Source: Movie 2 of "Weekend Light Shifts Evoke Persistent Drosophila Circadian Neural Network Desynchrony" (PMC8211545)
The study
The authors culture whole brains from adult male Drosophila and image luciferase reporters of clock proteins for about 11 days, while giving the brains simulated day/night light schedules, with or without a shift that mimics a human weekend.

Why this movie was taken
It compares two light schedules. All brains carry XLG-PER-Luc, a luciferase reporter of the clock protein PERIOD; brighter white means more bioluminescence. Left, "Control LD": six brains, unshifted schedule. Right, "Weekend light shift": six brains, lights delayed 3 h on the evening of recorded day 3 and advanced 3 h on the morning of day 6. "Day" is 12 hourly cycles of 15 min light and 45 min dark; "night" is 12 h dark. Images are taken in darkness and averaged into 45-min bins. The caption gives 9 days of schedule then 2 days of constant darkness; the methods give 8 then at least 3. A clock in days is printed, starting at 0.50; the bar beneath it is not explained. 5x objective; no scale bar. Cell groups are not labelled.

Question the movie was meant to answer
How does the PERIOD reporter signal behave over days in cultured brains, and does it differ between the two light schedules?

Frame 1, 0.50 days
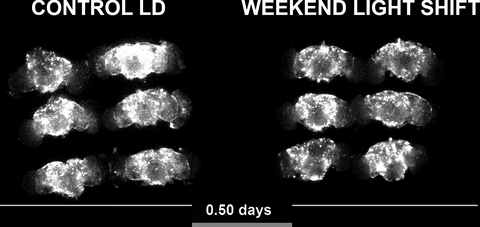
Each of these twelve explanted fly brains contains many cellular clocks. From other work, CLOCK/CYCLE drives *period* and *timeless*; PER and TIM proteins build up, enter the nucleus late in the evening or at night and shut down their own transcription, and their decay restarts the roughly 24 h loop. Light resets it: cryptochrome, active within many clock neurons even without the compound eyes, triggers TIM degradation, leaving PER unprotected. Because the reporter is tied to PER, its bioluminescence should follow PER abundance, provided luciferin supply and cell health hold. The experiment asks whether a 3 h delay, then a 3 h advance, disturbs this rhythm compared with a steady schedule.

At this point all twelve brains are making the reporter strongly. Signal comes from many bright spots and diffuse glow across the central brain, while the optic lobes are mostly fainter. The many sources suggest that glia, known to express *per* (PMC5767304), contribute along with the roughly 150 clock neurons, though single cells cannot be identified here. One control brain is nearly saturated and outshines all the others; the remaining brains overlap in mean signal between the groups, so the two cultures start from similar reporter levels. One time point cannot reveal phase or synchrony.

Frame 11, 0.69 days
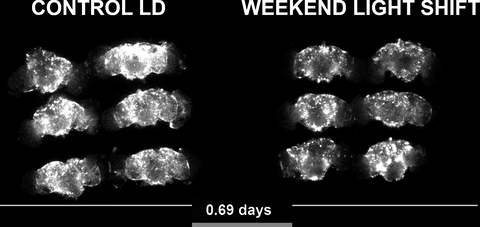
PER-reporter level is falling across the brains of both groups over about 4.5 h, but at very different rates. The shift-group brains lose about 9-28% of their signal, whereas the controls lose only 1-7% and most barely begin to fall before about 0.6 days. In the shift brains the diffuse glow of the central brain and optic-lobe margins thins while many bright spots persist, so the cell-body rim stands out more against the darker neuropil. The most intense control brain also loses some of its near-saturated glow, but saturation hides how much. One shift-group brain keeps several strong, rounded patches near its midline, and it falls least in its group.

This probably includes the falling limb of the cycle. In other work, the kinase Doubletime phosphorylates PER, SLIMB marks it for proteasomal destruction (PMC3413713), and repressed *per* transcription stops replacing it. A settling of luciferin or of the freshly explanted tissue could also dim a whole dish together; only a later rise would favour the clock. Both groups still share one schedule, so the faster loss in the shift group is a difference between cultures, such as substrate access or tissue health, and not a response to the weekend lighting.

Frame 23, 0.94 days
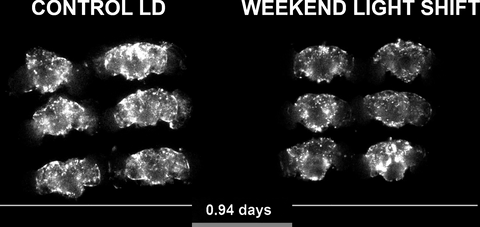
PER reporter keeps draining from the brains of both groups over these 6 h, so across the tissue its loss still outpaces new synthesis. The fall is slow and steady, with no sudden step and no upturn. It is clearest in the diffuse central-brain glow, while discrete spots and the cell-rich rim remain, and the most intense control brain has dropped far enough for its internal regions to show. In the shift-group brain with strong midline patches, a ring around a darker core now stands out; its identity is uncertain, perhaps cells or glia around a tract or neuropil.

About 10.5 h of decline would fit the falling half of a daily cycle, probably continued PER turnover with little replacement. It fits a culture-related run-down equally well, because no trough has appeared. Spots that persist may be cells with more reporter, slower turnover or a later phase; one falling limb cannot separate these.

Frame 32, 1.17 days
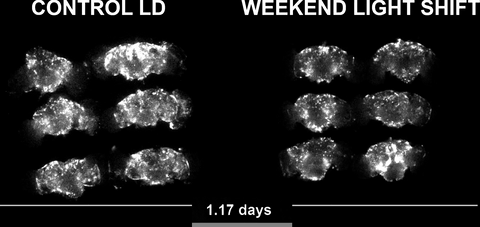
Net loss of the PER reporter has slowed or stopped over these 5.5 h. Group averages fall only a few per cent, so new synthesis probably now roughly balances breakdown, as expected near a trough. Rises are small and scattered. The brightest control brain gains slightly along its dorsal side, the lower control brain beside the midline of the culture field brightens a little toward one lateral edge while its total stays flat, and two shift-group brains gain about 2-4%. A simple run-down of luciferin or health shared by all brains fits this levelling less well, but the rises are too small and local to establish a cycle.

In the shift-group brain with strong midline patches, whole-brain reporter slips slightly and the midline level hardly changes. The ring is still present, and the elongated patches beside and below it stand out more because the tissue around them has dimmed. That points to uneven loss of reporter, with these cells or glia holding more of it, although settling of the unfixed tissue could sharpen the outlines. Because the schedules are still identical, these differences reflect individual brains, not the light shift.

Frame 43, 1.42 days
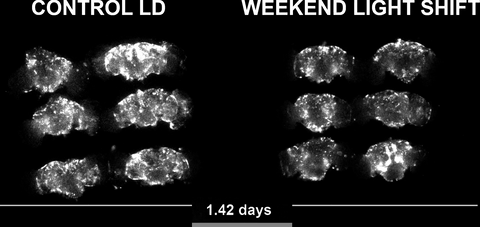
PER reporter stays near a plateau in most brains of both groups over these 6 h, so synthesis and breakdown still look roughly matched. The brightest control brain stays near-saturated dorsally, the lower control brain beside the midline of the culture field gains about 9%, mainly toward one lateral edge, and the outer controls dim by 2-5%, so no shared rise develops. That matters because we are now 22 h past the first frame: a strong 24 h rhythm on a steady baseline should have brought PER back toward its starting level. The early fall therefore probably included culture settling or luciferin run-down, with any clock rhythm shallow or masked by it.

The patched shift-group brain shows the clearest change of pattern, as its midline ring opens into two columns over these hours with little change in total reporter. In the middle control brain beside the midline of the culture field, a rounded ventral neuropil territory, which had already dimmed relative to its surroundings by 0.94 days, now stands out a little more. Outlines that sharpen without a change in level suggest tissue flattening or moving through focus, probably more than PER turnover, though cell-specific changes remain possible.

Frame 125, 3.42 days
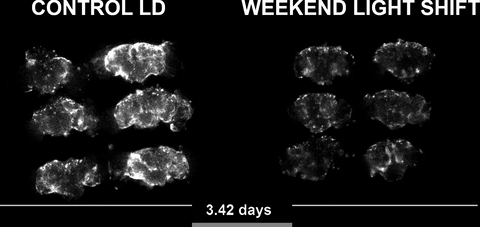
Over two days the brains' average reporter output has drifted down, with a shallow daily rhythm riding on it. These frames lie 48 h apart, so a 24 h clock should be at a similar phase in both. Yet all six shift-group brains have dropped to half their level or less, while the three strongest control brains keep about 80-100% and the lower one gains signal toward one lateral edge. More than half of the shift group's loss was present by 2.42 days and most of the rest by 2.75, so the delay on the evening of day 3 probably did not cause it; luciferin access or tissue health may differ between the cultures.

During the last day, the control brains dim after about 2.4 days, bottom out near 2.87 and recover by about 12% at 3.33, repeating the early fall's timing. This favours PER cycling over run-down alone, as suspected earlier. The shift group falls steeply too, stays low until about 3.0-3.2 and regains only about 5% by 3.42, probably because a steeper run-down is hiding the rise. The midline columns persist but fade, so they are lasting structures that lose reporter.

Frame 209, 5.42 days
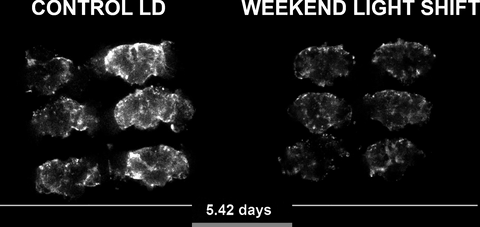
The shift-group clocks have slipped behind the control clocks. After the lights were delayed on the evening of day 3, PER reporter in the shift brains reaches its low near 3.94 days against 3.81 in the controls, and its next high near 4.56 against 4.33. All six shift brains lag by about 2.5-3.5 h around the 4-day cycle, outside the spread of the controls, whereas before the shift they trailed by an hour or less. The lag matches the 3 h imposed and then shrinks a little, with lows near 4.88-4.94 against 4.81-4.87. From other work, light early in the night removes TIM while PER/TIM are still building up, which sets the loop back; a later dusk would act this way. Light acting directly on reporter level could add to it.

In the controls, reporter drains from neuropil and rim together after about 4.5 days and recovers to a high near 5.33, about 24 h after the last. Loss of luciferin or health would lower the baseline but would not easily produce these recoveries, so PER turnover followed by renewed synthesis is the better account. The dim shift brains swing at least as widely in proportion to their level, so their clocks are late, not weak. At 5.42 days they are still climbing while the controls have levelled off.

One shift brain's midline columns are breaking into patches, probably from uneven reporter loss or tissue settling.

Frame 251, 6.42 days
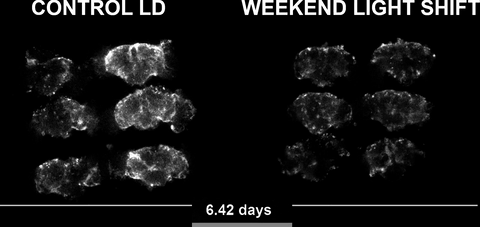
The shift-group clocks rejoin the controls within this cycle. Their PER reporter is still late at first, peaking near 5.56 days when the controls have been falling since about 5.33. It then drops by about a third in 6 h and reaches its low near 5.81, together with the controls, and both groups climb to a high near 6.3-6.4. The shortened fall removes the 2-3 h lag. The scheduled 3 h advance on the morning of day 6 probably does this, since from other work light arriving late in the night destroys TIM early, exposes PER to breakdown and moves the loop forward. The movie does not mark when lights came on, so the order of light and reporter fall cannot be read directly.

Across the control brains the reporter reaches its low near 5.81-5.87, 24 h after the previous one, and recovers to about 85% of yesterday's high, so run-down continues beneath the rhythm.

In the middle outer control brain, one compact spot near a lateral edge, bright on earlier days too, loses half its signal and regains all of it, while its surroundings recover only partly. It is perhaps a cell cluster with a strong, well-sustained clock, although focus could contribute.

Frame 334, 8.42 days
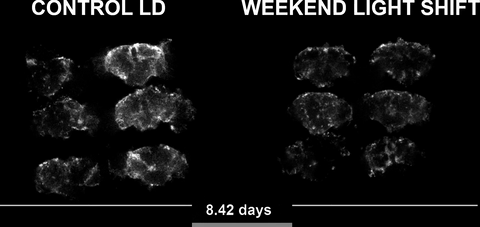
PER-reporter cells complete two more cycles, now with the two groups in step. In the controls, reporter is lowest near 6.81-6.87 and again near 7.75-7.87 days, with highs near 7.4-7.5 and 8.33-8.42. Neuropil and rim fall and rise by similar fractions, so many cells probably remain in similar phase, as shared light cycles would favour.

The shift brains reach their lows near 6.81 and 7.81, at most about an hour ahead of the controls, which is less than one step between images. Their earlier lag has therefore gone and has stayed away for two days after the schedule was restored. Their swing is also wide: from the 7.81 low to the 8.42 high they gain about 45-75%, more than any control brain at 15-40%. A clock running in good synchrony on a low baseline would do this; so would a smaller constant glow beneath the rhythm.

The compact spot in the middle outer control brain dims and recovers at the same times as its surroundings, so PER cycling explains its daily changes better than focus drift. Compared with 6.42 days, the inner control brains have lost 20-33% of their reporter, while most shift brains have lost less, so run-down is narrowing the group difference.

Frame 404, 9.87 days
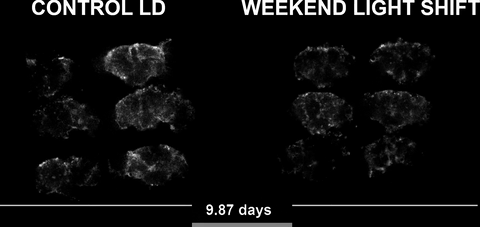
The control clocks complete another, shallower cycle, while most shift-group brains stop showing one. Control reporter falls after 8.5 days, more slowly than on earlier days, and reaches its low only near 9.06, about 6 h later in the day than before. It then gains about 12% by 9.44 and thins again across neuropil and rim, the compact spot of the middle outer control brain included. The 9.44 high is about a third lower than the 8.42 high. Much of the dimming between 8.42 and 9.87 is therefore run-down and smaller amplitude, with clock phase adding to it.

The shift brains also fall after 8.5, by about 30%. Then five of the six stay flat or keep sinking when the controls rise; only the midline-patched brain shows a clear high near 9.4.

The change probably reflects constant darkness. From 8.5 days the images come at even 1.5 h steps, without the 2 h steps that earlier filled half of each day, as if hourly light pulses had stopped. The slower fall fits losing a daily light signal that hastens TIM and PER loss. The control cycle would then be driven by the feedback loop itself. Cells drifting out of phase without light could flatten the shift brains, but weaker cycling, luciferin depletion or failing health in that culture could do the same.

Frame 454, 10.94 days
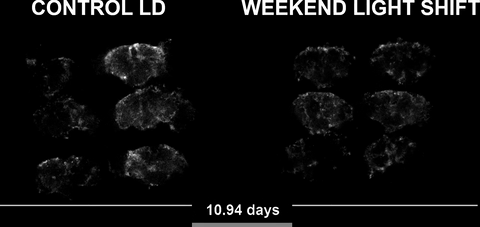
The PER-reporter cells now show at most a very shallow daily cycle over a falling baseline. The control brains hold a weak plateau, with a rise of only about 3% from 10.0 to 10.25 days, then thin across neuropil and rim by 10.75-10.94. The endpoints lie almost 26 h apart, at similar clock phases, so the dimmer controls at the end point mainly to run-down.

Both accounts of the schedule should place this interval in constant darkness. From other work, the feedback loop can run without light, but without shared daily resetting cells may drift apart, so their PER peaks and troughs cancel in the summed glow. Weaker cycling within each cell, luciferin depletion or failing health would look much the same. Several inner control and shift brains keep their outlines, so gross breakdown is not needed to explain their loss. The upper outer control brain and one lower shift brain are reduced to fragments, where local tissue deterioration is possible.

Most shift brains fade by only a few per cent to about 15% without a clear peak, although the midline-patched brain still rises by about a tenth around 10.4 days. Their lower signal predates the shift, and their rhythm was strong again after it, so this ending cannot show that the weekend schedule caused lasting damping.

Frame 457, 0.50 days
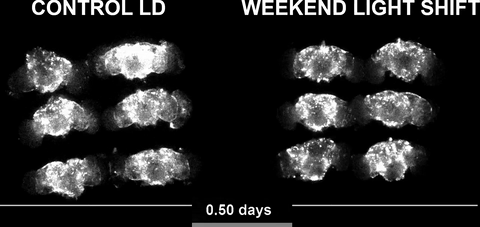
The brains have not recovered their PER reporter: the printed clock is back at 0.50 days, so the recording has restarted and this is the same tissue before its decline. Set against the 10.94-day state, it shows the net loss. Fresh brains have dense bright spots and strong central glow, with faint optic lobes, whereas after more than ten days only about 5-22% of the signal remains in each control brain and 5-17% in each shift brain, as a weak rim and neuropil haze.

Clock phase may add to this contrast, since 0.50 lies near the daily high and 10.94 comes late in a fall, but daily peaks also shrank, so long-term run-down probably dominates. Luciferin depletion, cell loss and weaker or less synchronous cycling remain possible.

The outer controls and a lower shift brain lose most of their outline, while several inner controls and shift brains keep theirs, so local tissue deterioration may add to the loss in some explants. Both groups lose heavily and to a similar extent, so this comparison does not implicate the light shift.

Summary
From other work, CLOCK/CYCLE drives *period* and *timeless*; PER and TIM build up, repress their own genes and are degraded, while light resets the loop through cryptochrome and TIM loss. Here the PER reporter starts at similar levels in both groups at 0.50 days and drains, faster in the shift group, to a plateau by about 1.0-1.4. It does not rebound fully, so a settling of the culture probably adds to the clock. From about 2.4 days all twelve brains cycle daily over a sinking baseline. Control lows come near 2.87, 3.81, 4.81-4.87, 5.81-5.87, 6.81-6.87, 7.81-7.87 and 9.06 days. The shift brains fall about 3 h behind after the delay and rejoin the controls by the low at 5.81. From 8.5 days, when the image spacing suggests the light pulses have ended, the control rhythm is later and shallower and most shift brains go flat. By 10.94 days 5-22% of the signal remains and some brains are fragmentary. Desynchrony, weaker cycling, luciferin depletion or failing tissue could each contribute. The last frame is the restarted movie.

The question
Yes, for timing. The PER reporter cycles about daily in both groups, and the schedules differ in phase. All six shift brains lag by about 2.5-3.5 h around day 4 and about 2 h around day 5, outside the range of the six controls, compared with an hour or less before the shift. From 6 to 8.5 days they are in step or up to an hour early. This is what clocks following first the delay and then the advance would do, and the authors' companion animation of reporter phase shows the same course. The movie does not show whether light reset the loop or acted partly on reporter level directly. Brightness does not separate the schedules: most of the shift group's extra loss came by 2.75 days. The shift rhythm is dim but not weak, with a larger relative swing than the controls just before darkness. Its flattening afterwards could be a cost of the shift or a poorer culture; replicate dishes are needed.

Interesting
1. *PER and TIM reporters look out of phase.* By the printed clocks, PER reporter is highest late in the first half of each day and lowest near 0.8 of a day, while the paper's TIM-Luc brains peak near 0.75-0.87. From other work both proteins accumulate at night (PMC3413713). Clock labels may not mean the same light phase in each movie, or whole-brain PER signal may come largely from cells with another phase. Confident in the pattern, unsure of the cause. Test with both reporters in one dish and lights-on marked.

2. *The shift brains lose their rhythm in darkness.* Five of six show no rise around 9.44 days when all controls rise 7-17%, although one cycle earlier they swung more widely. Cells realigned by light may be coupled too loosely to stay together without it; weak tissue is the alternative. Moderate confidence. Test with single-cell traces, and unshifted brains of equal brightness.

3. *Rim and interior cycle alike.* Daily swings are similar in the cell-rich rim and the interior of most brains, so the weak interior bands in the one-line kymograph are not general. Neurites, glia and scattered light may all carry the same rhythm. Fair confidence. Test with neuron- and glia-restricted PER reporters.

4. *Optic lobes fare unevenly.* Several faint lobes keep less than a tenth of their signal by 5.42 days, while others, such as one lobe of the middle inner control, hold most of theirs. Dissection injury or lost retinal input could impair some; focus or luciferin access could also explain it. Low confidence in the cause. Test with viability dyes and a constitutive luciferase.

